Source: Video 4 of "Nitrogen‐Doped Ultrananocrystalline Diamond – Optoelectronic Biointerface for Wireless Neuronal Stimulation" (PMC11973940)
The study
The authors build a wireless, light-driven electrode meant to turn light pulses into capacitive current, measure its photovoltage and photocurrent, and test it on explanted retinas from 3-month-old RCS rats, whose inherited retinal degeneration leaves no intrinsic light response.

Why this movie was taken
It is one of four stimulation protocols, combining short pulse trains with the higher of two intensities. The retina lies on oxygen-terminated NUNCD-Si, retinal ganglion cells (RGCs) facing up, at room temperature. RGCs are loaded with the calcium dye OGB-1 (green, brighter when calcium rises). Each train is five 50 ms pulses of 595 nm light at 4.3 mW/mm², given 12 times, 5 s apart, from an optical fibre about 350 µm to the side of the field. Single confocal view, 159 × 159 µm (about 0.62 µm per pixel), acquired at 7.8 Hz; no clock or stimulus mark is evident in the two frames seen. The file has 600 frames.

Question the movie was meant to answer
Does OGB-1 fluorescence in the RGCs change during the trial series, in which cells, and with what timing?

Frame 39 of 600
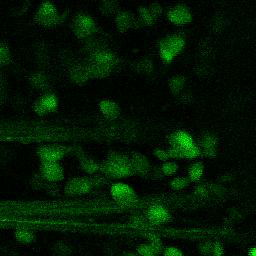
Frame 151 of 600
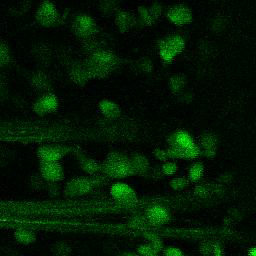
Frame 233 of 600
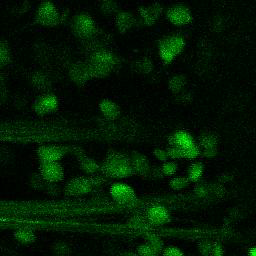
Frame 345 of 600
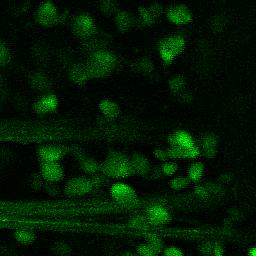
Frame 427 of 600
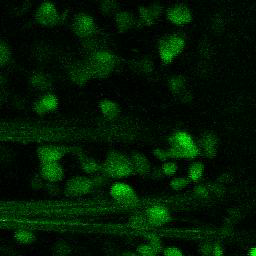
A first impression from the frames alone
Cells at the same scan depth in the frame start responding one or more pulses apart. Seen and measured in the notes: the upper cell of the pair rises by the gap after the first pulse, the small cell by the second, and the lower stacked body usually only by the third. The small cell and the lower stacked body lie at nearly the same raster height, so scan lag cannot explain their difference; scan lag to the pair's upper cell should be only around a tenth of a frame. Inference: the late cell sums several pulses to reach threshold, or receives slower synaptic drive. Because trains recur every 38.8 frames, the sampling phase shifts from train to train, so the 12 trains together could resolve onset more finely than one frame. That would help separate direct depolarization from network drive.

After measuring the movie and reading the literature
Neighbouring retinal cells answer different parts of flashes
In one piece of blind rat retina on a light-driven diamond electrode, two cells reacted within about 30 thousandths of a second of a flash train starting, one only after the first flash ended, and one only around the third flash, in that order across 12 repeats.

Not tested, and not testable in these files: pulse-number series, synaptic block, bare silicon at the bright level, a second retina. So the timing is shown, the mechanism is not.

The first reader saw cells at one scan depth start one or more flashes apart and suggested late cells sum several flashes. The timing is real in the five cells timed. The summing idea fits one of them, with a caveat.

Light leaking into the picture draws each 50 ms flash across the scan lines, giving a clock: flashes every 100 ms, sampling phase shifting with each train. With all 12 trains sorted by true line time, C and H rise during flash 1 (8 [4, 30] and 4 [-10, 28] ms). D rises at 60 [54, 82], just after flash 1 ends. A rises at 64 [26, 72], an interval reaching back into flash 1. B rises at 192 [180, 236], about flash 3. In the dark gap after flash 1, B is above noise in 0 of 6 sampled trains, after flash 2 in 1 of 5, after flash 3 in 4 of 4. The one early crossing rests on 38 of 268 pixels. C is up after flash 1 in 5 of 5. Reducing the other cells to B's signal and noise does not make them late, so the proposed refutation fails.

One bright 500 ms pulse (S2) separates causes. D steps up at light-off in 12 of 12 trials, with nothing positive during the light. Its 'delay' in the train is the length of flash 1. A steps up at light-off in 9 of 12 but usually also answers light-on, so it is mixed. The electrode's current reverses at light-off; that this drives D is inference, and rebound from inhibition would look alike. B gives 10% after a train but 2% after the long pulse, above threshold in 2 of 12 trials, although that pulse carries more charge. It does show a small early rise of about 3% in the long pulse. So B is not silent to one pulse; its large response needs the train, and a fixed 200 ms latency does not fit. In dim light C responds clearly; A, B and D do not.

The paper plots A on a slow axis and maps active cells, with no onset analysis; the S5 and S6 images could not be opened. The nearest paper opened, PMC13277505, already shows offset-firing cells and cells needing trains in blind mouse retina; PMC5816604 shows train-dependent types in RCS rats. What is left is their timing side by side in one field on a capacitive photoelectrode. Bright-light or thermal contributions remain possible, as the bare-silicon control is dim only. The decisive test is one to five flashes of varied length, with and without synaptic block, on coated and bare silicon.

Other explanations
Scan lag: true line time used, A and B at nearly the same rows; <1%.
Light leak: synchronous in all cells, and the gaps and post-light samples are leak-free; <2% as cause of the order.
Weak signal hiding B's early rise: equal-SNR test fails to reproduce it; <5%. B's core pixels alone, noisier with one sparse outlier, give the same picture: gap 3 +0.09 to +0.11 in 4/4.
Summation alone for every late cell (first reader): contradicted for D by S2 and for A by its rise before flash 2; about 10%.
Fixed slow synaptic latency for B: S2 should show a rise near 200 ms; it shows a small early one instead; about 7%.
Neighbour or neuropil contamination of B: response map confined to the soma, core agrees; but the upper stacked cell touching it also looks late (gap 3-4 in 6/8, gap 1 in 1/6); about 10%.
Leak mismatch across the field creating B's small S2 rise: the leak is uneven, 6.1 to 2.3 grey levels left to right; possible for absolute values, less so for early minus late.
Residual photoreceptor vision or heating at 4.3 mW/mm2: not excluded; the bare-silicon control is one dim protocol. Onsets within about 30 ms at room temperature argue against photoreceptors (inference); about 15%.
Direct versus network drive: cannot tell.

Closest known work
Nearest, PMC13277505 (opened), rd10 mouse whole-cell: most OFF ganglion cells do not fire to a single strong pulse but can be driven by high-frequency trains; OFF-alpha cells fire after stimulation ends, by rebound after AII inhibition. Same: train-dependent and offset cells in degenerate retina. Left as new: seeing a light-on, a light-off and a train-dependent cell timed together in one field on a capacitive photoelectrode, at 10 Hz with 50 ms flashes; cell types here are unknown.
PMC5816604 (opened), RCS rats on photovoltaic arrays: distinct response types, some cells suppressed for several pulses after the first, prolonged response after the last pulse read as OFF. Differs: 4 ms pulses at 20 Hz, spikes.
PMC6243018 (opened), rd1: short and long (about 0.2 s peak) network responses. Differs: B's delay is not a fixed latency.
PMC11070775 (opened), GCaMP6f RCS calcium imaging: thresholds and strength-duration; no match for 'latency', 'summation' or 'offset'.
PMC11097263, PMC10604198, PMC8284336, PMC9407683: seen in search only, not opened.

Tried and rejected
Against my reading: B's small early S2 rise (+0.035±0.006; +0.029±0.005 leak-cancelled) means it is not silent to one pulse; B crosses threshold in 1/5 gap-2 samples, on 38 of 268 pixels; A's onset interval [26, 72] reaches into flash 1, and A responds during light in S2; D's early S2 value is -0.027±0.006, a dip or leak mismatch; D was up in only 3/5 gap-1 samples.
Drift, motion, saturation, repeated frames: not the cause. The briefing's 'about 300 distinct frames' is not so.
Census: 55 peaks, 18 listed as responding, most too dim to time; no population claim. B2, the upper stacked cell, also looks late but also responds weakly in the dim train. Fits for B2, I and J in a check were too broad to use; E, F, G and K were fitted but not pursued. Onset fits of C and H in S2 were too broad. Cell I steps up again about 388 ms into the long pulse and is weak in trains; set aside. H looks partly light-off in dim S1, noisy; set aside.

